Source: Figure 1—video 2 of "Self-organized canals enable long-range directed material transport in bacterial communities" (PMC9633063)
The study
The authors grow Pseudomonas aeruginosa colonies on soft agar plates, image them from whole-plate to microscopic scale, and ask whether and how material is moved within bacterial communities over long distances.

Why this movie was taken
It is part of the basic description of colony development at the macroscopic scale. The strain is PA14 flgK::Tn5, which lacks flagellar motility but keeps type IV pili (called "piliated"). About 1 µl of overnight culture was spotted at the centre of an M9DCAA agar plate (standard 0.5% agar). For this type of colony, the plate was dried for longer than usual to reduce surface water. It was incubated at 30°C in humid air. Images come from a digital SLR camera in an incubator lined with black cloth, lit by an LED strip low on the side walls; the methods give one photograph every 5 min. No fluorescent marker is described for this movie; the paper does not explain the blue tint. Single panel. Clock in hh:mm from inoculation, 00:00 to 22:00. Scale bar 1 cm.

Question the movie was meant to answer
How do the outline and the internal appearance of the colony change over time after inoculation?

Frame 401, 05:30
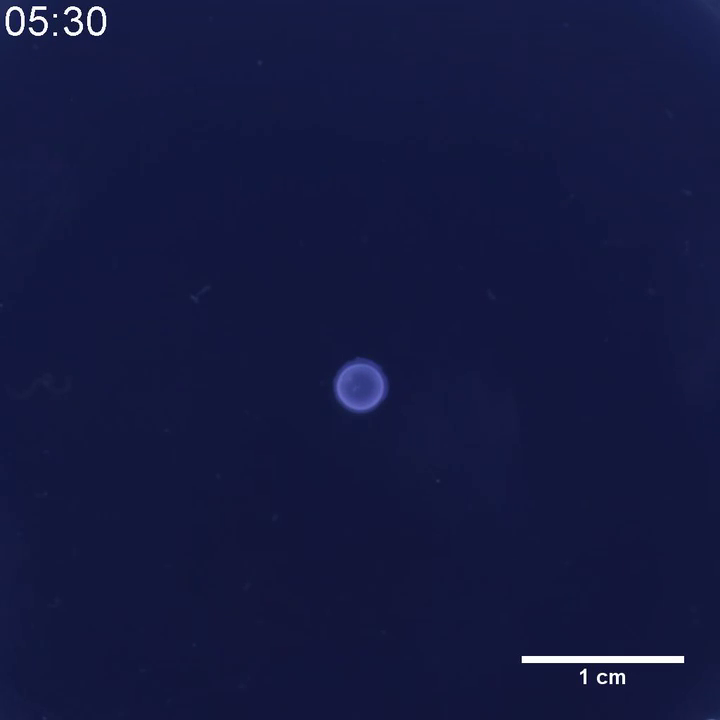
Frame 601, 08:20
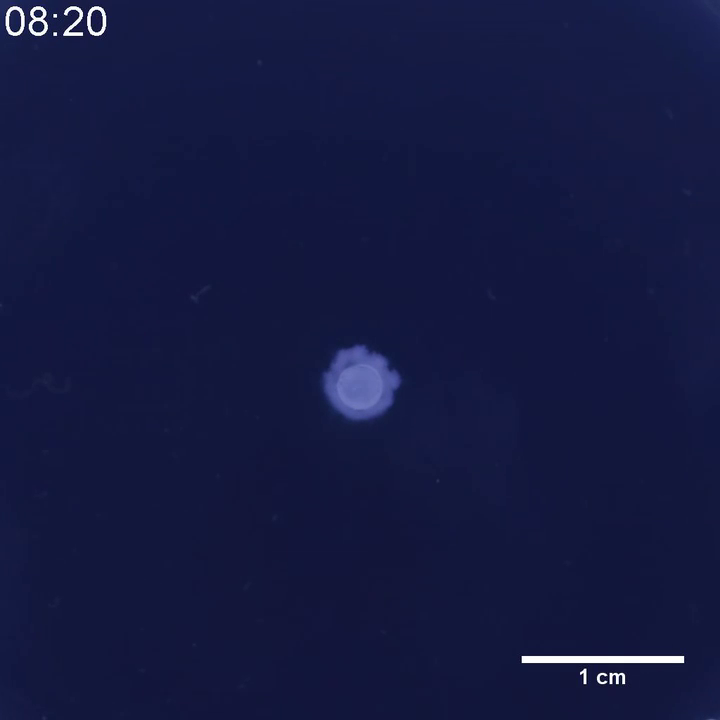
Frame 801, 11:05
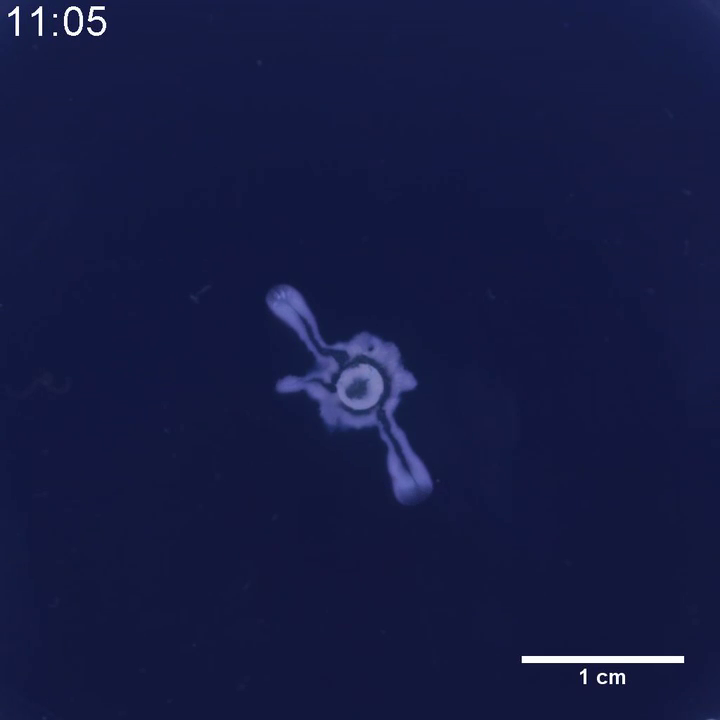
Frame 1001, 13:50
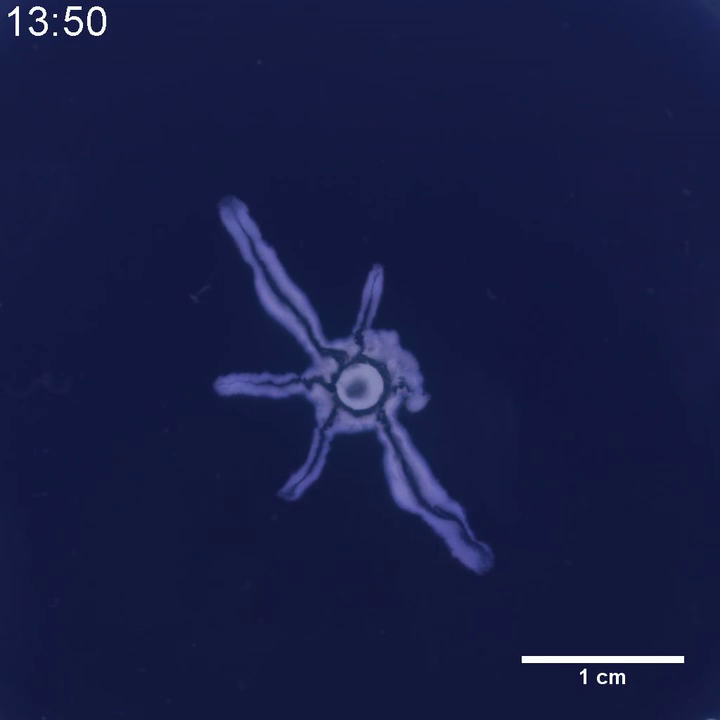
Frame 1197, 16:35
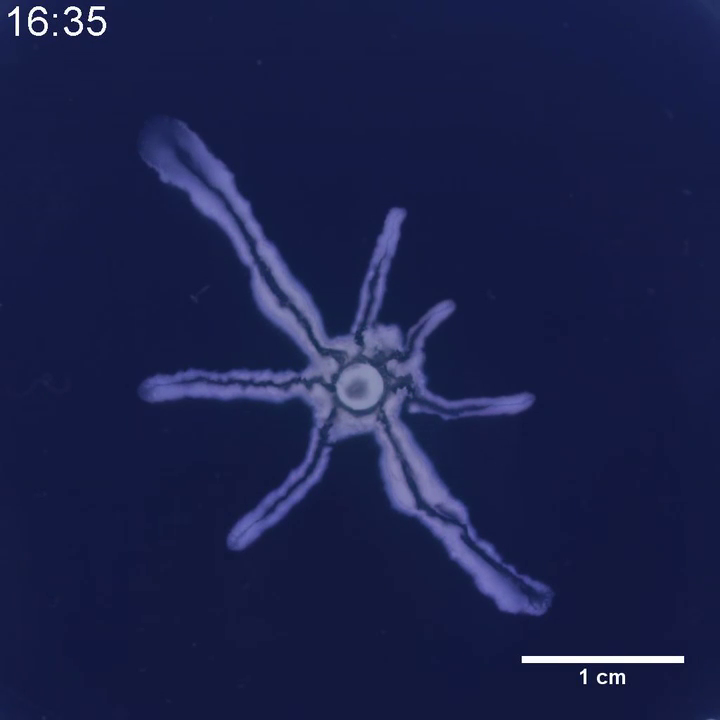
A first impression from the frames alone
Cell-poor patches appear inside the colony before a branch erupts there, so lanes may start branches rather than follow them. Seen: dark patches beside the old rim (08:20-08:45) come before the first branches (about 09:10). A small isolated dark pit in an otherwise filled lobe (about 10:00-11:15) lies, within the resolution of the sheets, where the branch that erupts soon after 12:00 has its lane root. A dark gap opens behind the hooked lobe at 13:20-13:50, and a branch leaves there by 14:20. Inference: fluid or surfactant may collect locally, exclude cells, and then breach the pinned edge. The reverse order, with an advancing tip thinning the cells behind it, fits the isolated pit less well. The pit also suggests that some lane segments start apart from the moat and connect later. It is a small feature, and its link to the later lane is tentative.

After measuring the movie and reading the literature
Dark rim gaps do not pinpoint new branches
In one bacterial colony, dark gaps open along the old rim around the time the edge starts to push out, but the isolated pit is a trapped piece of outside edge that fills in beside a later branch, and the gaps soon ring nearly the whole colony, so they were not shown to mark where branches start.

Limits first. This is one colony with seven branches and one pit. Cause and effect could not be ordered, fluid is not visible, and none of the 4 other movies opened shows a branch being born.

A colony of flagella-less Pseudomonas aeruginosa sits as a disc with a fringe, then throws out branches, each with a dark lane. The first reader proposed that cell-poor patches come first and that branches start there, leaning most on a small isolated pit.

The pit (1 of 1) does not support this. Followed back, it is a notch in the outer edge at 08:20-08:55 that two lobes close over by about 10:00. It stays in place and slowly fills. When the northern branch erupts at 12:00, its lane opens about 8 pixels (0.5 mm) away, and for almost two hours both are seen side by side. This meets the reader's own refutation condition.

The rim patches are real. They open before the NW and SE branches sprint at about 09:10, but the edge is already moving. By matched fractions of change the gap leads in 3 of 3 early branches, by 5-20 minutes; by absolute thresholds the edge leads in 3 of 3, by 10-20 minutes. The eastern gap deepens while its lobe swings out, before the branch proper at about 14:00 but not before the movement.

Nor were patches shown to choose the place. They cover half the ring by 09:30 and 94% by 12:00, so all four late branches start beside a moat that is almost everywhere; one dark sector never branched. The three early roots fit the patches no better than rotated angles (p 0.16-0.35), a weak test.

Evidence against my reading: a faint dip at the northern lane site and a moat kink about 30 minutes before that breakout, a dark gap at the north-eastern root near its breakout, and the matched-criteria lead.

My inference (about 65%) is that the patches are the first pieces of the canal system, cleared as fluid moves outward while the fringe yields. The paper says canals emerge at about 8 h, can arise in nearly symmetric colonies, run one per branch and need not coincide with expansion; it proposes shear banding. Figure 1F shows these gaps at 9 h without comment. Elsewhere, swarm tendril tips and the surfactant edge advance together.

What is left is a small possibility that rim clearing helps the first breakouts. Faster imaging of several colonies would decide it.

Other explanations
(a) Fluid/surfactant collects locally, excludes cells, then breaches the edge there. For: patch lead in 3 of 3 early branches by matched criteria; faint N dip and moat kink about 30 min ahead; NE gap; moat bulge ranks high at NE (0.00) and N (0.14). Against: absolute thresholds reverse the order in 3 of 3; ring 94% dark by 12:00; a dark sector never branches; rotation p 0.16-0.35; bulge rank weak at E (0.33) and opposite at SSW (0.95); the pit fails. Its direct tests, height profiling and artificial cell-poor spots, cannot be run here. About 20%.
(b) An advancing tip thins cells behind it. For: the N mid-fringe lane opens strongly only within 15-20 min after breakout; strict-threshold rim clearing follows edge speed-up. Against: rim patches lie at the disc edge rather than behind the tip, offset by about 18 deg (NW) and 20-27 deg (SE); faint precursors at N and a lane shadow at SSW as its corner begins to move. As sole cause about 10%.
(c) Imaging artefact. Against: patches persist, widen and join; the quiet sector's rim band changes only from 1,660k to 1,753k in the same photographs. Under 3%.

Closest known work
Nearest: PMC9633063 (opened): same movie; canals arise inside nearly symmetric colonies, one per branch; it does not time rim gaps against individual branches. Left as new: only the history of one pit and the timing of rim gaps for 7 branches in one colony. PMC9629828 (opened): commentary, same mechanism, calls it intriguing that canals arise only in certain regions. PMC10327653 (opened): in swarms, tendril tips and the surfactant boundary expand in lockstep (r=0.99); same theme, but outer boundaries and not inner gaps. PMC10540860 (opened): review; a liquid-like zone precedes tendril growth; Marangoni and pressure-driven models; internal gaps at branch roots not seen in the passages read. PMC8073002 and PMC6491038 (abstract openings only): branching and growth optimisation; thin-film swarm theory.

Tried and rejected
Pit as lane root: rejected, separate positions. Rim darkness as a predictor of branch angle: rotation p 0.16-0.35, n=3; nearly whole ring dark before the four late branches. Moat bulge as a predictor for late branches: rank among unbranched angles SSW 0.95, N 0.14, E 0.33, NE 0.00 (lower means more bulged), inconsistent over 4 branches, with root angles chosen by hand. Several mid and outer zone onset times in a check (7.58 h) are bare agar outside the early fringe and were not used. SE edge radii in a check sometimes jump to 7.58 mm on an isolated agar speck; a check used a contiguous-edge rule and a check the first crossing outward from the fringe.

